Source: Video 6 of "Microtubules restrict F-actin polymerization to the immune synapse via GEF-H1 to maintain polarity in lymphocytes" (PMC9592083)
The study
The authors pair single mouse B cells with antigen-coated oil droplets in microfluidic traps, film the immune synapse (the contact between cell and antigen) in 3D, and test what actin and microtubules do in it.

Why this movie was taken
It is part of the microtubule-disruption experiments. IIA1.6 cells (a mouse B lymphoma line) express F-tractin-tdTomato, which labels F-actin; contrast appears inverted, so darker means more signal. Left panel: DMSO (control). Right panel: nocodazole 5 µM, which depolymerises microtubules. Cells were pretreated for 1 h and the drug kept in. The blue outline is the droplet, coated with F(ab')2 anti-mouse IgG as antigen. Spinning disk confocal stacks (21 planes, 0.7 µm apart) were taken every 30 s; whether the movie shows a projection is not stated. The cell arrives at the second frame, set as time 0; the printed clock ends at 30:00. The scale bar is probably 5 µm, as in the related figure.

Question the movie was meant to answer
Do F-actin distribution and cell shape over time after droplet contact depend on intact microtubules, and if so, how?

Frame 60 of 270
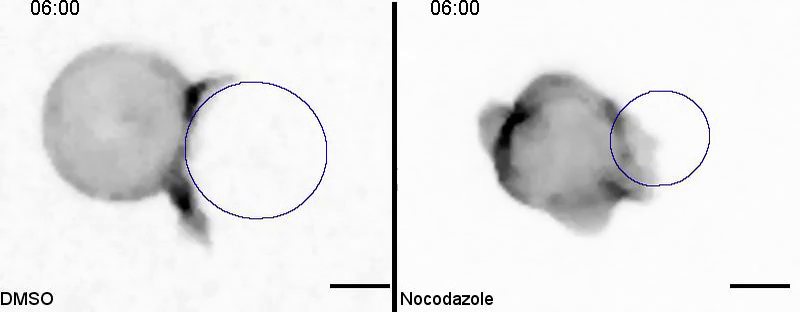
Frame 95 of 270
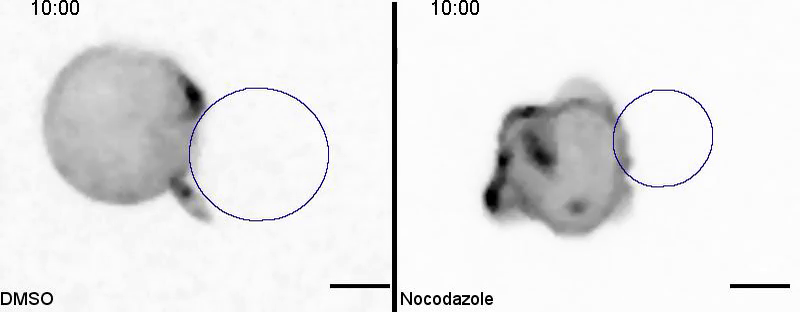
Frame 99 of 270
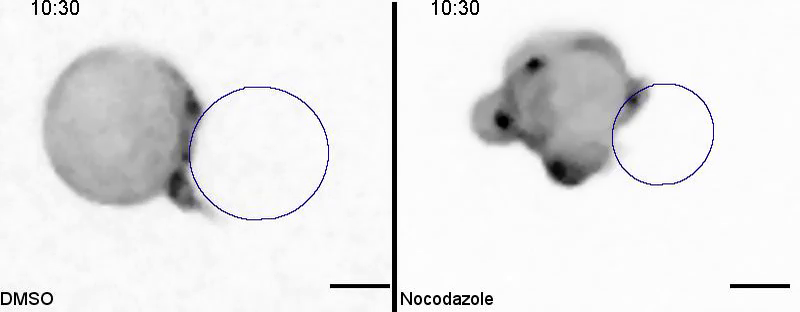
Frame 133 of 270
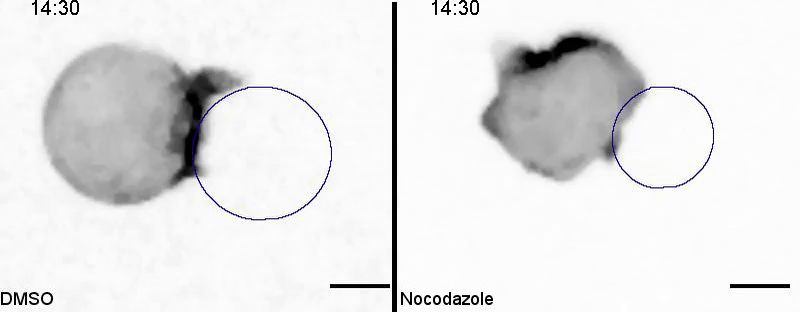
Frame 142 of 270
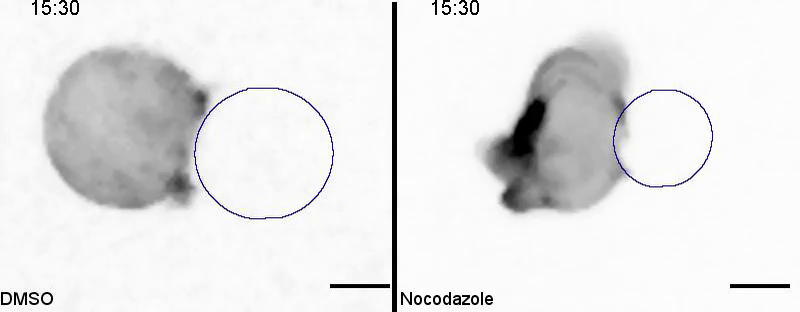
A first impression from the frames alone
Rear cortex alternates between pale bleb and dense contracted F-actin about once a minute. Seen: between about 06:00 and 14:00 the rear is a pale extended bleb at one time point and shorter or F-actin-dense at the next, through most rounds (for example 08:00 dense, 09:00 tapered, 09:30 bleb, 14:00 dense lobe). The control rear shows no such alternation. Established: losing microtubules can provoke cortical contraction and oscillation in other cells, including vigorous contraction in a B cell line (PMC2705188). Inference: a RhoA-myosin oscillator, or a mechanical cycle of bleb inflation and cortex rebuilding. Because the cycle is two samples long, the true period could be shorter and aliased. The later loss of regularity is also unexplained.

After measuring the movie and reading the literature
Rear bleb flips every 30 seconds without microtubules
In one of the two comparable B cells whose microtubules were dissolved, the outer edge facing away from the antigen droplet switched between a pale bulge and a dense actin cap at nearly every 30-second image for about 17 minutes; the other such cell did not, and similar oscillations have been published for other white blood cells.

First, what is missing. The cause cannot be tested here: myosin and RhoA are not imaged in this cell, nothing is sampled faster than 30 s, and the only other F-actin nocodazole cell without a myosin inhibitor does not show the effect. The count is 1 of 2.

Take away a B cell's microtubules and its surface blebs; the source paper says so and traces it to GEF-H1 and RhoA. The question is whether the blebbing at the back of the Video 6 cell has a beat.

In this cell it does. Across 61 images I measured F-actin in the outermost 1.25 um of the rear, relative to the cell median. From 07:00 it goes 1.32, 0.65, 1.51, 0.66, 1.45, 0.60, 1.27, 0.76, and so on. The lag-1 autocorrelation over the whole record is -0.52 (shuffled p<0.0002). From 06:30 to 23:30, 32 of 35 images keep the same odd/even phase. The first reader underestimated its duration. It is a rim effect: mean actin over the whole rear does not alternate, and rear length does so only between 6 and 14.5 min. Side and front sectors show no such beat, nor does the control rear.

The Video 8 nocodazole cell has persistent blebs and no alternation. Neither do two cells with active RhoA, although that mimics nocodazole in the paper, nor single cells with inactive RhoA or a myosin inhibitor.

The likeliest reading, by inference, is a cortical oscillation of the kind already named in print: a bleb inflates, actin rebuilds beneath it, contracts, and it bulges again. B cells contracting in nocodazole are described in PMC2705188 (opened). A 1989 paper by Bornens and colleagues announces periodic cortical oscillation in microtubule-free lymphoblasts in its title, but I could not open it.

The tight lock to the sampling cuts both ways. It excludes a loosely random rhythm, but also fits a faster aliased cycle, or a cell paced by the imaging. Global brightness, area and position show no odd/even difference, so a simple acquisition artefact is unlikely, not excluded.

The paper plots variability of shape and four time points of this cell (Fig. 5); none of the figures examined plots rear actin over time. Individual DAG traces from nocodazole cells in the author response also jump between time points, a lead worth digitising.

This is a real, striking pattern in one cell, of modest interest. Several nocodazole cells imaged every 2-3 s, and at two frame intervals, would decide it.

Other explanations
Shares are exclusive, with 60% for the explanation above. 
1. Aliased faster cycle, near 20 s or 12 s (about 15%). For: two samples per cycle is the sampling limit. Against: phase stability would need an even closer match to the sampling. Untested. 
2. Locked to the imaging itself: light or stage/autofocus pulses every 30 s pacing the cell, or an alternating acquisition artefact (about 10%). For: phase follows odd/even image number in 32 of 35 samples. Against: cell area, solidity, median brightness, cell position and droplet outline show no odd/even difference (p 0.12 to 0.98); other sectors do not alternate; shapes really change. The clean DMSO panel is a separate recording, so it does not exclude this. 
3. A bleb or dense patch travelling round the cell past the rear (about 10%). For: lobes also appear above and below. Against: side sectors do not alternate. 
4. Random blebbing (about 5%). For: 1 of 2 cells, many possible rear measures. Against: p<0.0002 without choosing a window. 
Separate question: why the rear? Trap geometry (cell held in a trap, Fig. 5I) or the synapse; untested.

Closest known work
Nearest opened: PMC2705188: nocodazole makes suspended DT40 B cells contract vigorously through RhoA/ROCK. Same: B-lineage cells, same drug. Differs: no droplet, no rear location and no period in the passages read. 
PMC2808253 (opened): nocodazole makes T cells bleb via RhoA/ROCK, sequential blebs in one region; no alternation or period in the passages read. 
Closest by title, NOT opened: Bornens, Paintrand & Celati 1989, J Cell Biol, 'The cortical microfilament system of lymphoblasts displays a periodic oscillatory activity in the absence of microtubules: implications for cell polarity' (reference); Paluch et al. 2005, Biophys J, 'Cortical actomyosin breakage triggers shape oscillations in cells and cell fragments'; Pletjushkina et al. 2001. Their periods could not be checked. 
Left as new: in one cell with an antigen contact, the alternation is confined to the rear rim and keeps step with 30 s sampling for 17 min.

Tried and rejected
Whole-cell area, solidity, aspect ratio and mean rear intensity as the cycling quantity: no alternation. Rear-length column of a check discarded because the droplet fit failed in some frames; corrected in checks. Front-rear antiphase: correlations near 0. Odd/even artefact in global measures: none, but the cap itself is locked to image parity, so my earlier argument from phase slips is withdrawn. Video 5 nuclei: no alternation. Video 11: too slow. Guessed PMC ids for Bornens 1989 and Paluch 2005 did not open.

